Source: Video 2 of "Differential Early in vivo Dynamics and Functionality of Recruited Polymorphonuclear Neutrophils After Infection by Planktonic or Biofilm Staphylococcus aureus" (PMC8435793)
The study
The authors inject Staphylococcus aureus, grown either as free-floating (planktonic) bacteria or as biofilm, into the skin of the mouse ear pinna, and compare the early innate immune responses using live imaging, flow cytometry and cytokine assays.

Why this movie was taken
It is the biofilm half of a pair; Supplementary Movie 1 shows a planktonic injection site. A live, anaesthetised LysM-EGFP transgenic mouse received mCherry-tagged S. aureus SH1000 biofilm within the ear skin. (One line of the caption says planktonic, but its title and the matching figure say biofilm.) Green: EGFP+ innate immune phagocytes. Magenta: mCherry bacteria; hairs are autofluorescent and also appear in magenta. Single panel, spinning-disk confocal, apparently 10X objective; each frame is an average projection of a Z-stack. Stacks are 106.55 s apart, 16 frames. The printed clock (h:min after injection) runs from 02:55 to 03:20. Scale bar 100 µm.

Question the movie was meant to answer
Where are the green immune cells relative to the injected bacteria, and how do they move and behave over this period?

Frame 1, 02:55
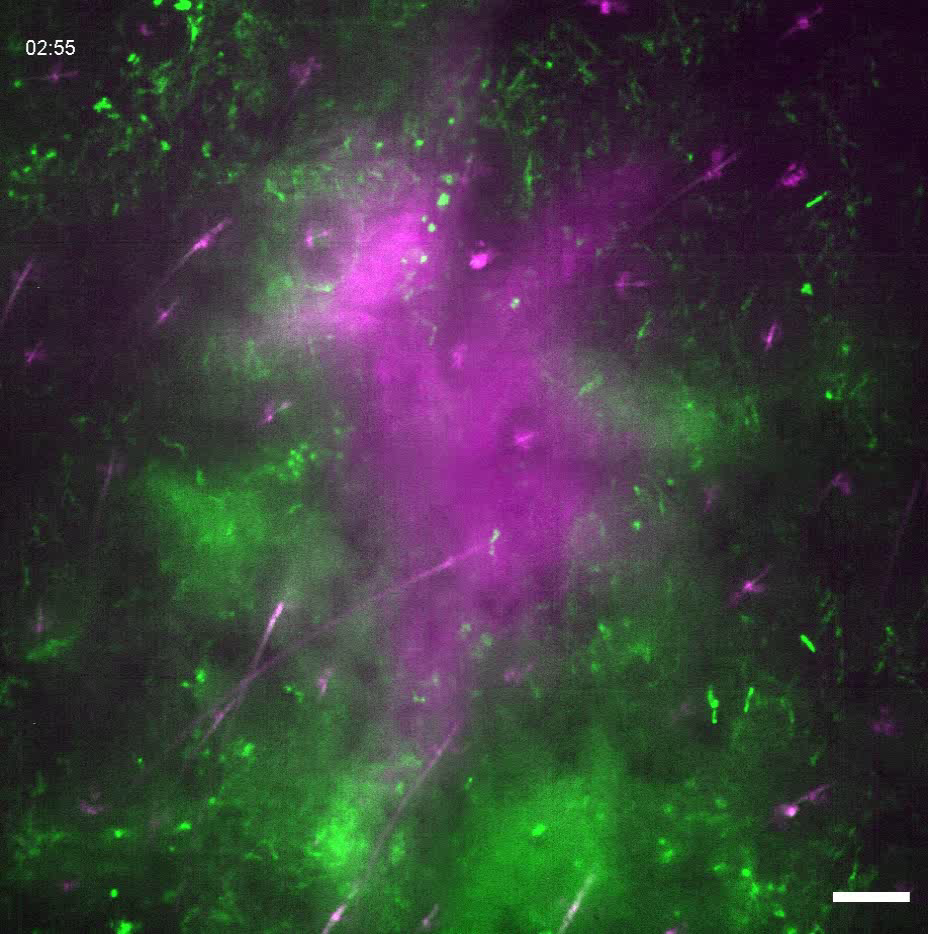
The ear dermis is mounting its early innate response to a staphylococcal biofilm. In LysM-EGFP mice the lysozyme M promoter drives EGFP in myeloid cells, typically brightest in neutrophils and dimmer in monocytes and macrophages. Neutrophils normally leave dermal venules within hours of infection, follow chemoattractants from bacteria and stressed tissue, and engulf what they reach. Biofilm bacteria are embedded in a self-made matrix, which in other systems can hinder engulfment and penetration. The experiment asks whether phagocytes reach and enter this deposit, and how they move around it.

At nearly three hours, mCherry bacteria form a continuous deposit several hundred micrometres long, densest near its upper end; the separate sharp shafts and star-shaped spots are probably autofluorescent hairs and follicles. Phagocytes are already plentiful, but mostly around the deposit: broad EGFP-rich zones flank it and lie beyond its lower end, probably crowded cells deeper in the tissue. Only scattered compact cells overlap the bacteria, chiefly by the densest part, and the averaged stack cannot tell whether they are inside, above or below it. Compact, rounded cells are probably recruited neutrophils, while thin, irregular ones farther out may be resident macrophages or cells squeezing through matrix or vessels. Whether the surrounding cells are advancing or held at the margin cannot be judged yet.

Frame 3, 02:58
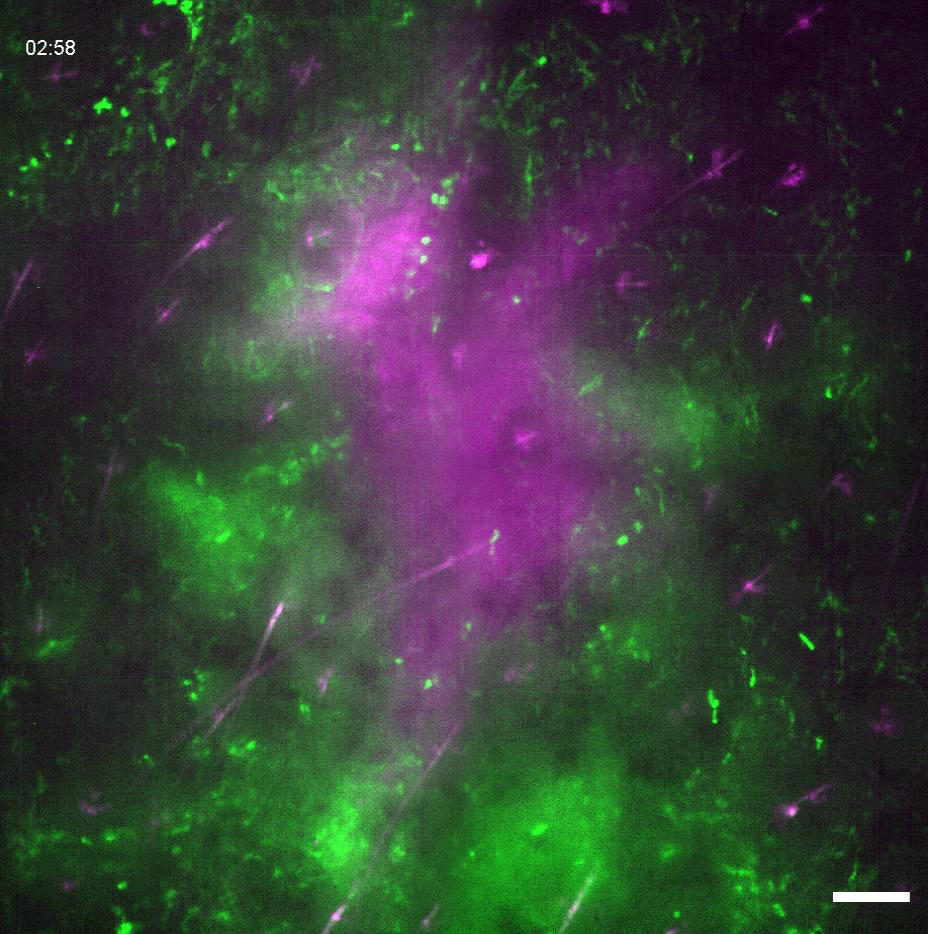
Phagocytes around the biofilm are actively crawling, but over these three and a half minutes they rearrange along its margin rather than pour in. Beside the deposit, a tight cluster of compact cells loosens into a loose file reaching toward the bacteria. The file's leading end stays at the edge, so cells have filled the gap behind it without crossing. Chemoattractants could draw them there, but the run is too short to tell a barrier from slow progress.

Cells overlapping the bacteria behave unevenly. Along the densest part, one cell apparently shifts about a cell diameter or two while its neighbour holds position. Over the thin lower deposit, a compact cell crawls about 20 µm up through the bacterial footprint, whereas an elongated cell higher up stays put. The still cells may be engaged with bacteria or physically hindered, though no engulfment is visible. Farther out, one rod-shaped cell shifts and shrinks to a faint remnant while others remain; such cells may be stretched inside capillaries. The mCherry deposit keeps its outline, showing no obvious clearance or dispersal.

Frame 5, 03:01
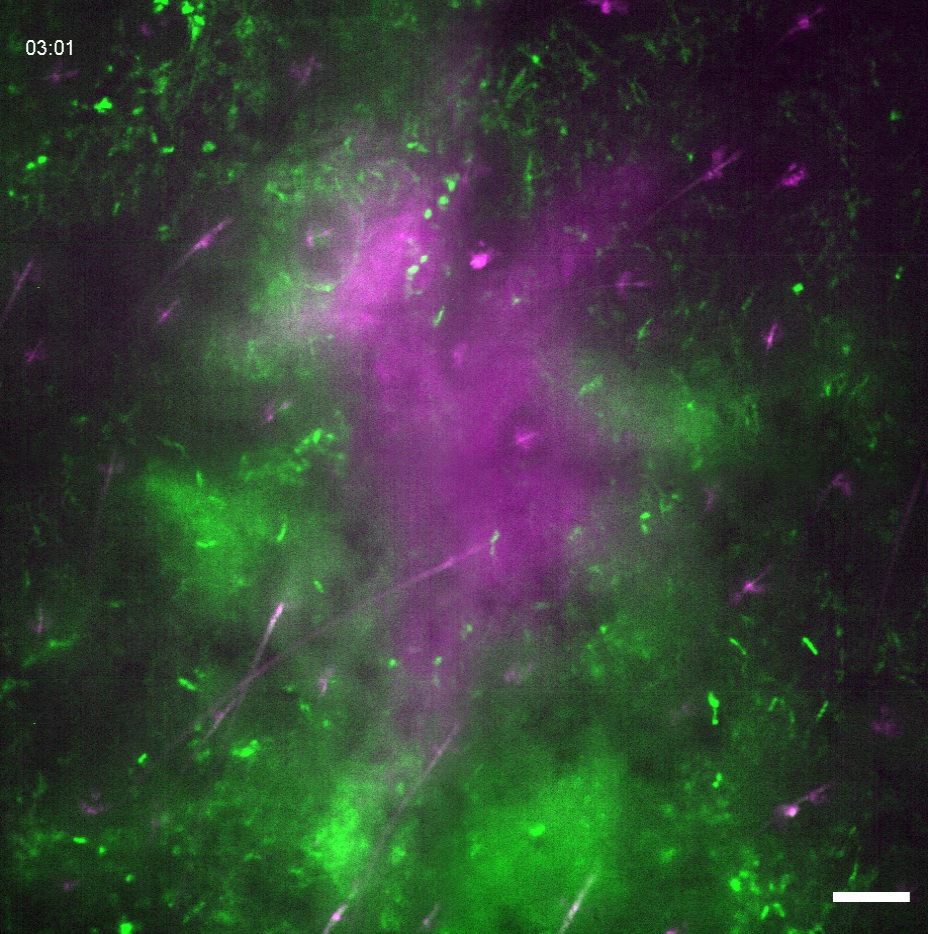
Phagocytes are now working along the edge of the densest biofilm in single file. Beside it, one cell of a tight pair separates and crawls about 20 µm toward the bacteria. Just ahead, an upper cell closes on its neighbour, then two cells reappear, one displaced into the bright mCherry zone. Their identities could have swapped at contact, but roughly 5-10 µm per minute fits neutrophil crawling. The shared track may be a matrix fibre, a vessel or the deposit's boundary; depth is still unresolved. Over the lower deposit, the crawling cell covers another 30 µm or so, unhindered by the bacteria, at least in projection.

Approach is not universal. On the opposite flank, a bright cell moves about 30 µm away from the deposit and meets another, so cells there may be following local or neighbour-derived signals. The file at the other margin bunches up without crossing, and the elongated cell over the lower deposit stays fixed. New rod-shaped cells appear in peripheral tissue, perhaps in capillaries. The mCherry signal has dimmed by about a tenth since 02:55, evenly over dense and thin parts while hairs hold their contrast. That suggests bleaching rather than erosion by the few cells touring the edge.

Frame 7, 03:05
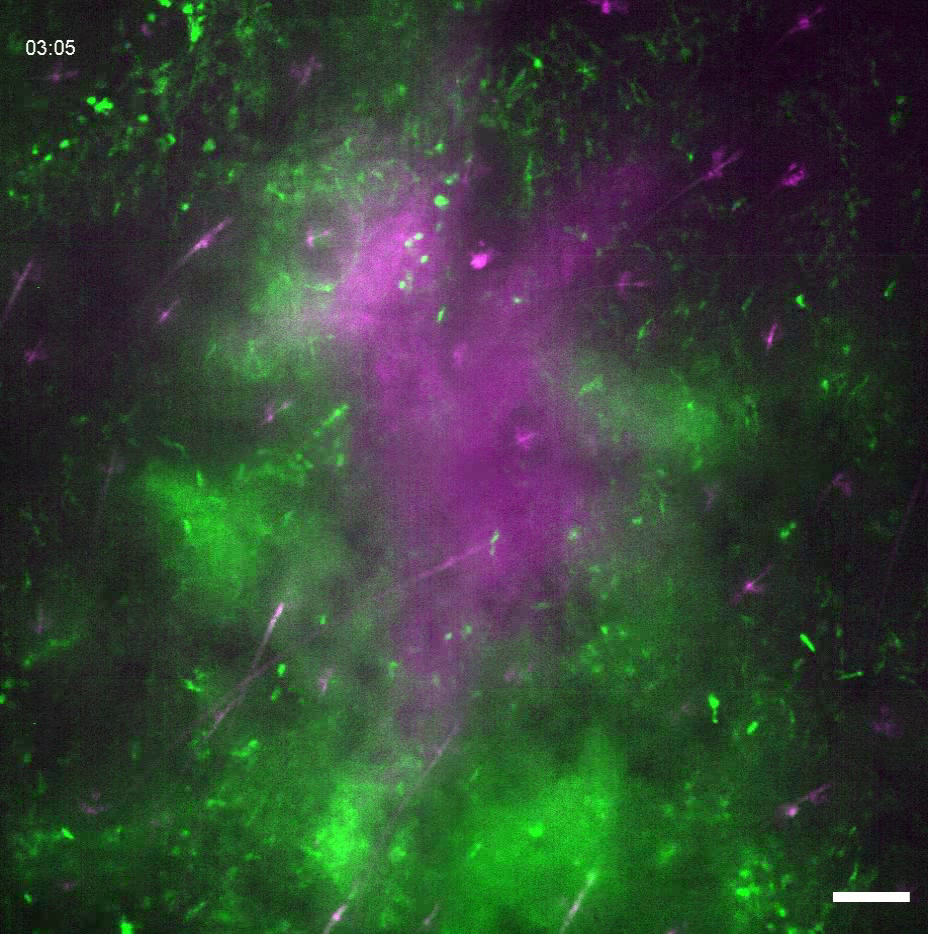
A few phagocytes now advance across the densest biofilm, so the margin is not an absolute stop, at least in projection. Compact cells over this bright mCherry area rise from about two to four. One leaves its static neighbour and creeps some 20 µm farther across the bacteria, while others arrive from the edge file; the closest match between frames gives roughly 9 µm per minute, though identities could swap. Behind them, the file's trailing cells bunch together. Local attraction by bacteria or by cells already there could explain this, but passage above or below the biofilm remains possible.

Over the thin lower deposit, a compact cell travels about 30 µm at similar speed toward a stationary neighbour, so cells can move within this footprint; the elongated cell stays fixed. On the opposite flank, clustered cells realign into a narrow line whose tip still stops at the margin, perhaps along a vessel or fibre. The mCherry signal keeps fading, by about 15% since the start, but evenly and without a gap where cells sit: contact, if it occurs, has not become visible clearance.

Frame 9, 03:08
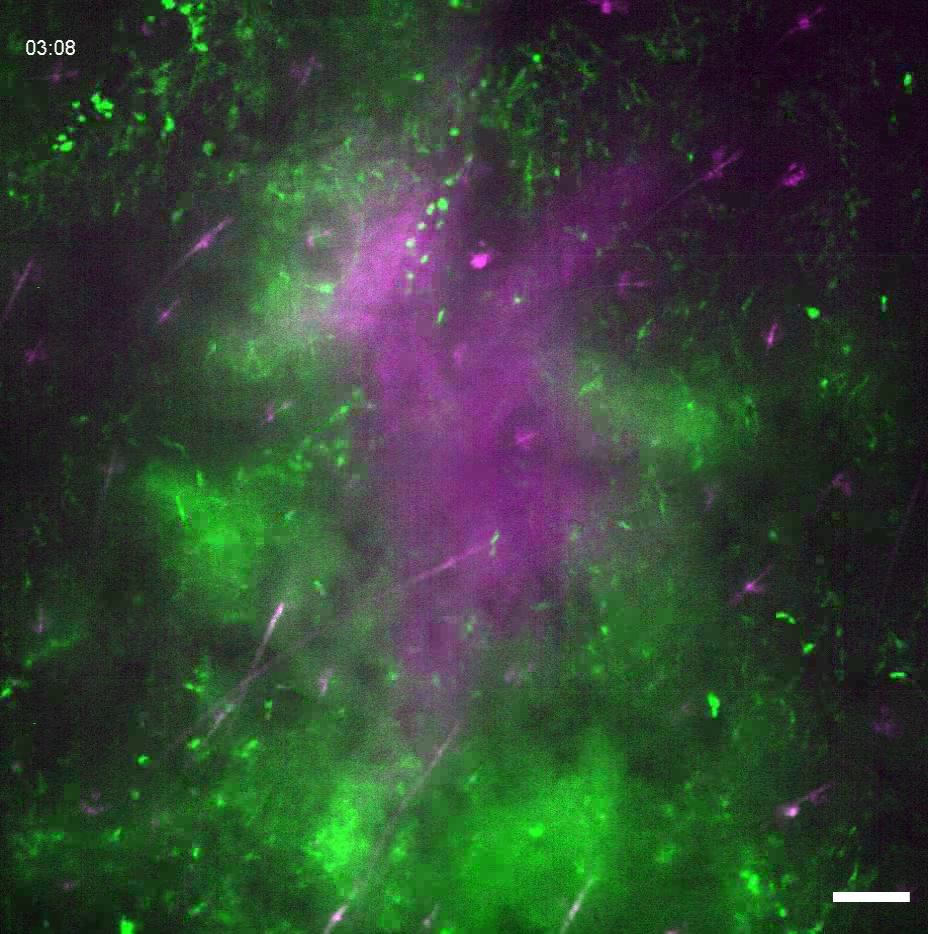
Phagocytes keep feeding into the upper flank of the biofilm, but they string out along it rather than spread through it. The bunch at the edge of the densest mCherry zone unpacks: one bright body becomes two lobes and then two cells about 15 µm apart, one nearer the bacteria, bridging the edge file with those already over the deposit. The chain now holds roughly half a dozen compact cells. Its deepest member edges a little farther and dims, and then the deepest visible cell lies slightly back, so it either reversed or sank out of view while another replaced it. A trailing cell crawls about 30 µm away along the margin, so traffic runs both ways, perhaps along a shared path of least resistance.

On the opposite flank, faint EGFP signal emerges just beyond the tip of the narrow line, the first hint that cells there may be crossing the margin. Over the lower deposit, the roaming cell reaches its neighbour and the two become one unresolved spot; the elongated cell remains fixed. Far from the deposit, scattered cells gather toward an existing cluster, which suggests local cues also guide movement. The mCherry fade continues evenly, with no local loss beside the cells.

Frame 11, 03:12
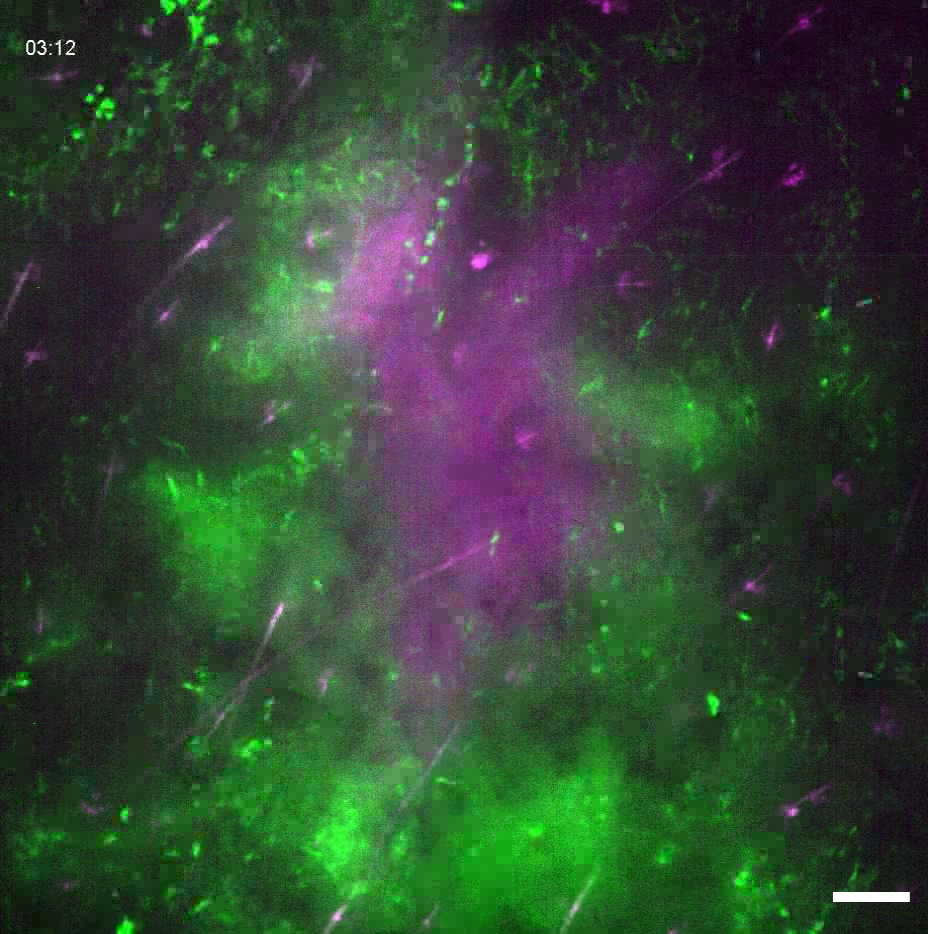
Phagocytes on the densest part of the biofilm now look stalled at the front while cells behind catch up. The three deepest compact cells hold position across the interval. Upstream, cells crawl down the same track at roughly 10 µm per minute and close into a tight pair just behind them. New cells appear at the outer end of the file, so supply continues. The static cells may be engaged with bacteria or held by matrix; the averaged stack cannot separate these, and no engulfment is visible.

The opposite flank now begins to send something inward: a narrow EGFP-bearing strand extends about 25 µm across the margin, in line with the file's former tip, while the file itself fades and a brighter cluster forms farther back. The strand may be one stretched cell or several end to end in a vessel or cleft. One peripheral cell, by the closest match, travels about 50 µm toward the deposit, faster than the edge cells and perhaps inside a vessel.

Diffuse EGFP has climbed by nearly a fifth over the deposit since 02:55 while fixed cells hold their brightness, probably phagocytes still accumulating out of focus. The mCherry fade stays even, and the elongated cell stays fixed.

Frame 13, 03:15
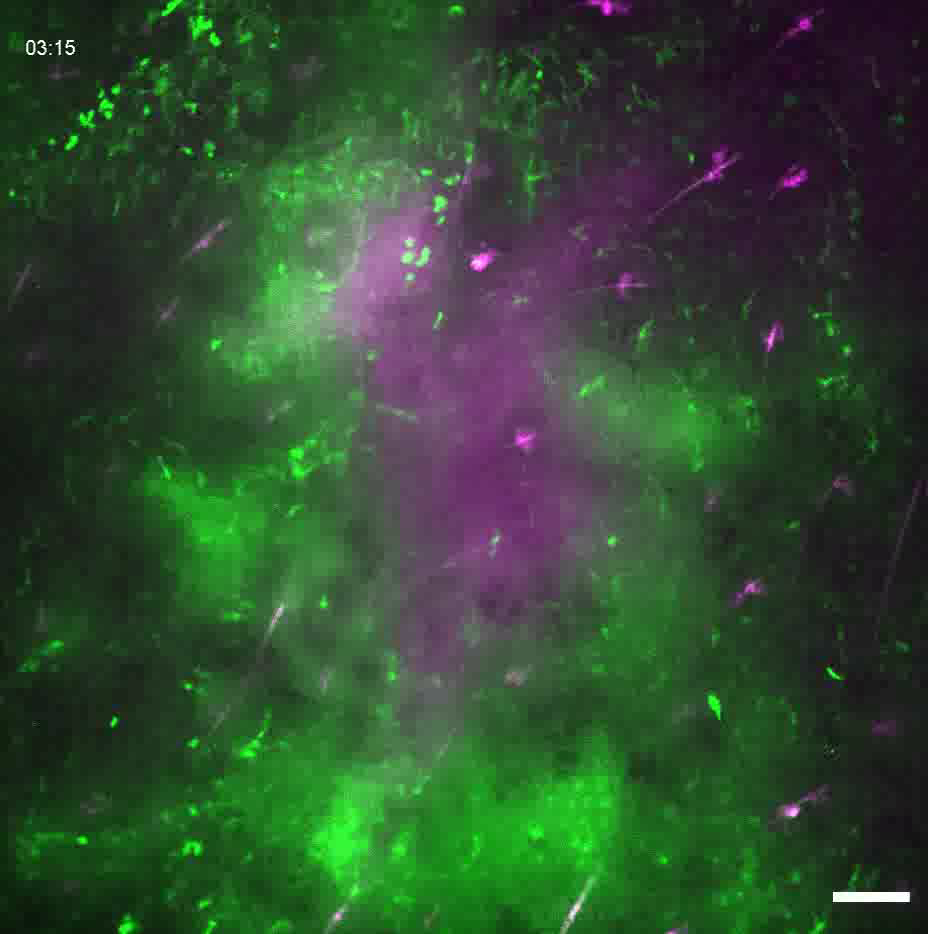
Phagocytes that were strung along the upper biofilm are now gathering into a tight group over its densest part. The two outlying compact cells of the group stay put, while one cell probably crawls about 20 µm deeper between them. A follower closes in beside it and now appears elongated. At least four cells sit within roughly 45 µm, leaving a gap back to the next pair in the file. The front hardly advances, but cells are still joining it. In damaged tissue, neutrophils cluster by relaying attractants such as LTB4 (PMC8298094), which may operate here; a physical trap is also possible.

On the opposite flank, the narrow EGFP strand pushes roughly 30 µm farther over the deposit's edge, so entry, at least in projection, is not confined to the upper file. Elsewhere a distant cluster unpacks into a diagonal string more than 100 µm long, not aimed at the deposit, perhaps along a vessel. The elongated cell over the lower deposit remains fixed. The mCherry deposit has paled steadily and evenly since the start, whereas hairs along one side fade only now as fine detail coarsens. Bleaching therefore explains most of the loss better than a depth change, and no local clearance shows.

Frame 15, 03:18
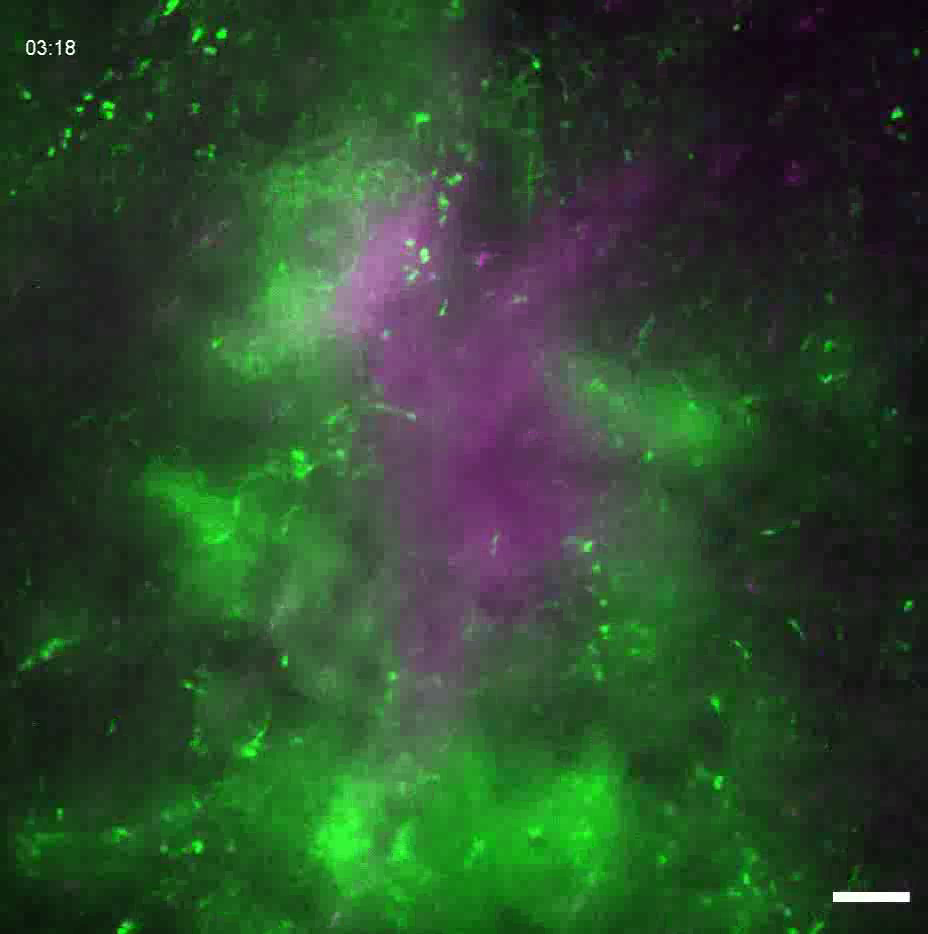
Phagocytes over the densest biofilm remain grouped, with four or five compact cells jostling within the same 45 µm, and the file behind them barely advances. This favours local retention, by attractants or matrix, over passage across the deposit. Meanwhile, two other cells crawl inward from different sides. One, along the deposit's middle edge, moves about 35 µm toward the dense zone, and another covers about 30 µm to the opposite lower margin, each near 9 µm per minute. The EGFP strand crossing the middle edge, now some 50 µm long, stops advancing. So entry may not depend on one track.

The arriving cell lines up with a string parallel to that lower margin, perhaps along a vessel. The string's lower cells were already there; its upper ones may have joined or simply been exposed, because superficial hairs vanish, probably as the imaged depth changes. The mCherry deposit and its cell cluster persist while the neighbouring hair fades, so both probably lie deeper than the hairs, though engulfment remains unresolved. The elongated cell over the lower deposit is still fixed but dimmer, and the bacteria show no convincing clearance.

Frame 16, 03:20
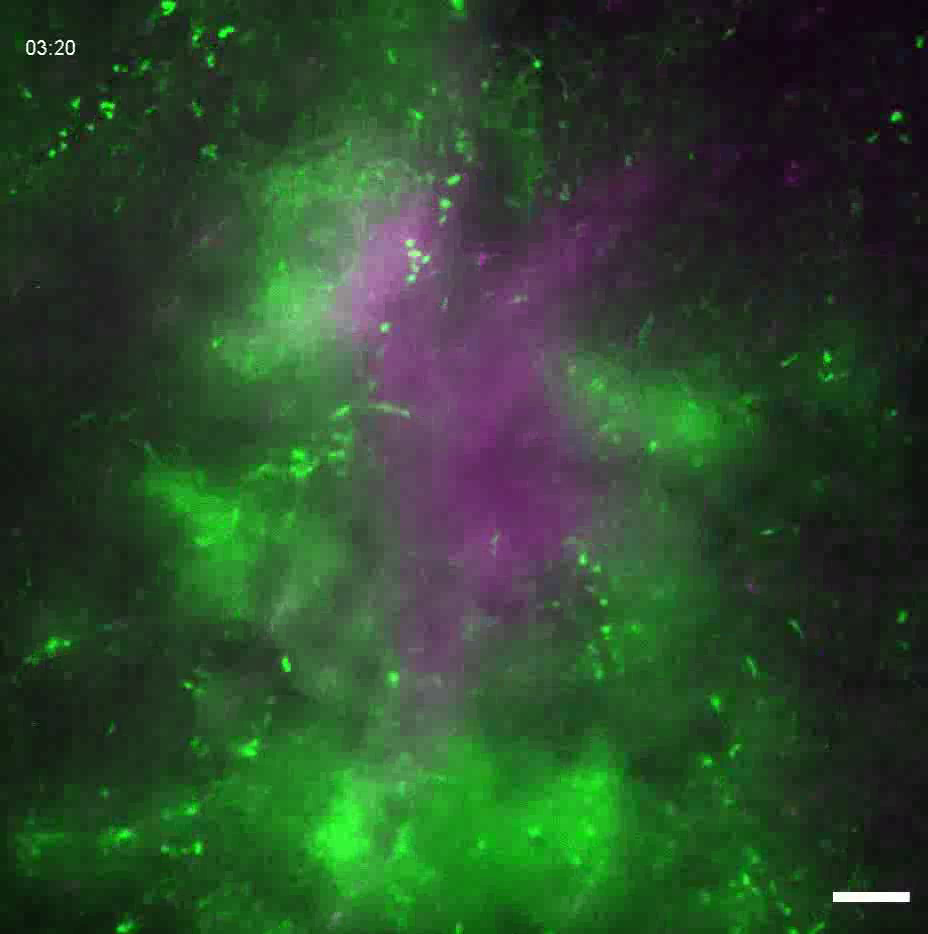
Phagocytes over the densest biofilm stay tightly grouped: about five compact cells still sit within roughly 45 µm. They shift places and pack closer, perhaps because one from the deep edge has moved inward. The file behind them barely advances, again favouring local retention, by attractants or matrix. Below them, a lone cell over the deposit becomes rounder and brighter but creeps only about 10 µm toward the group. The EGFP strand at the middle edge brightens along its length without reaching deeper.

At the opposite lower margin, the newly arrived cell moves about 15 µm along the edge instead of farther in, while most of its string holds still. A faint cell just inside that string also keeps its place, so nothing visibly enters there. The elongated cell over the lower deposit has not moved.

Over these 25 minutes, phagocytes keep crawling, but most remain around the biofilm, with only small groups overlapping it. The mCherry signal has lost about 30%, evenly across the deposit and with its outline intact, which fits bleaching better than clearance; penetration and engulfment remain unresolved.

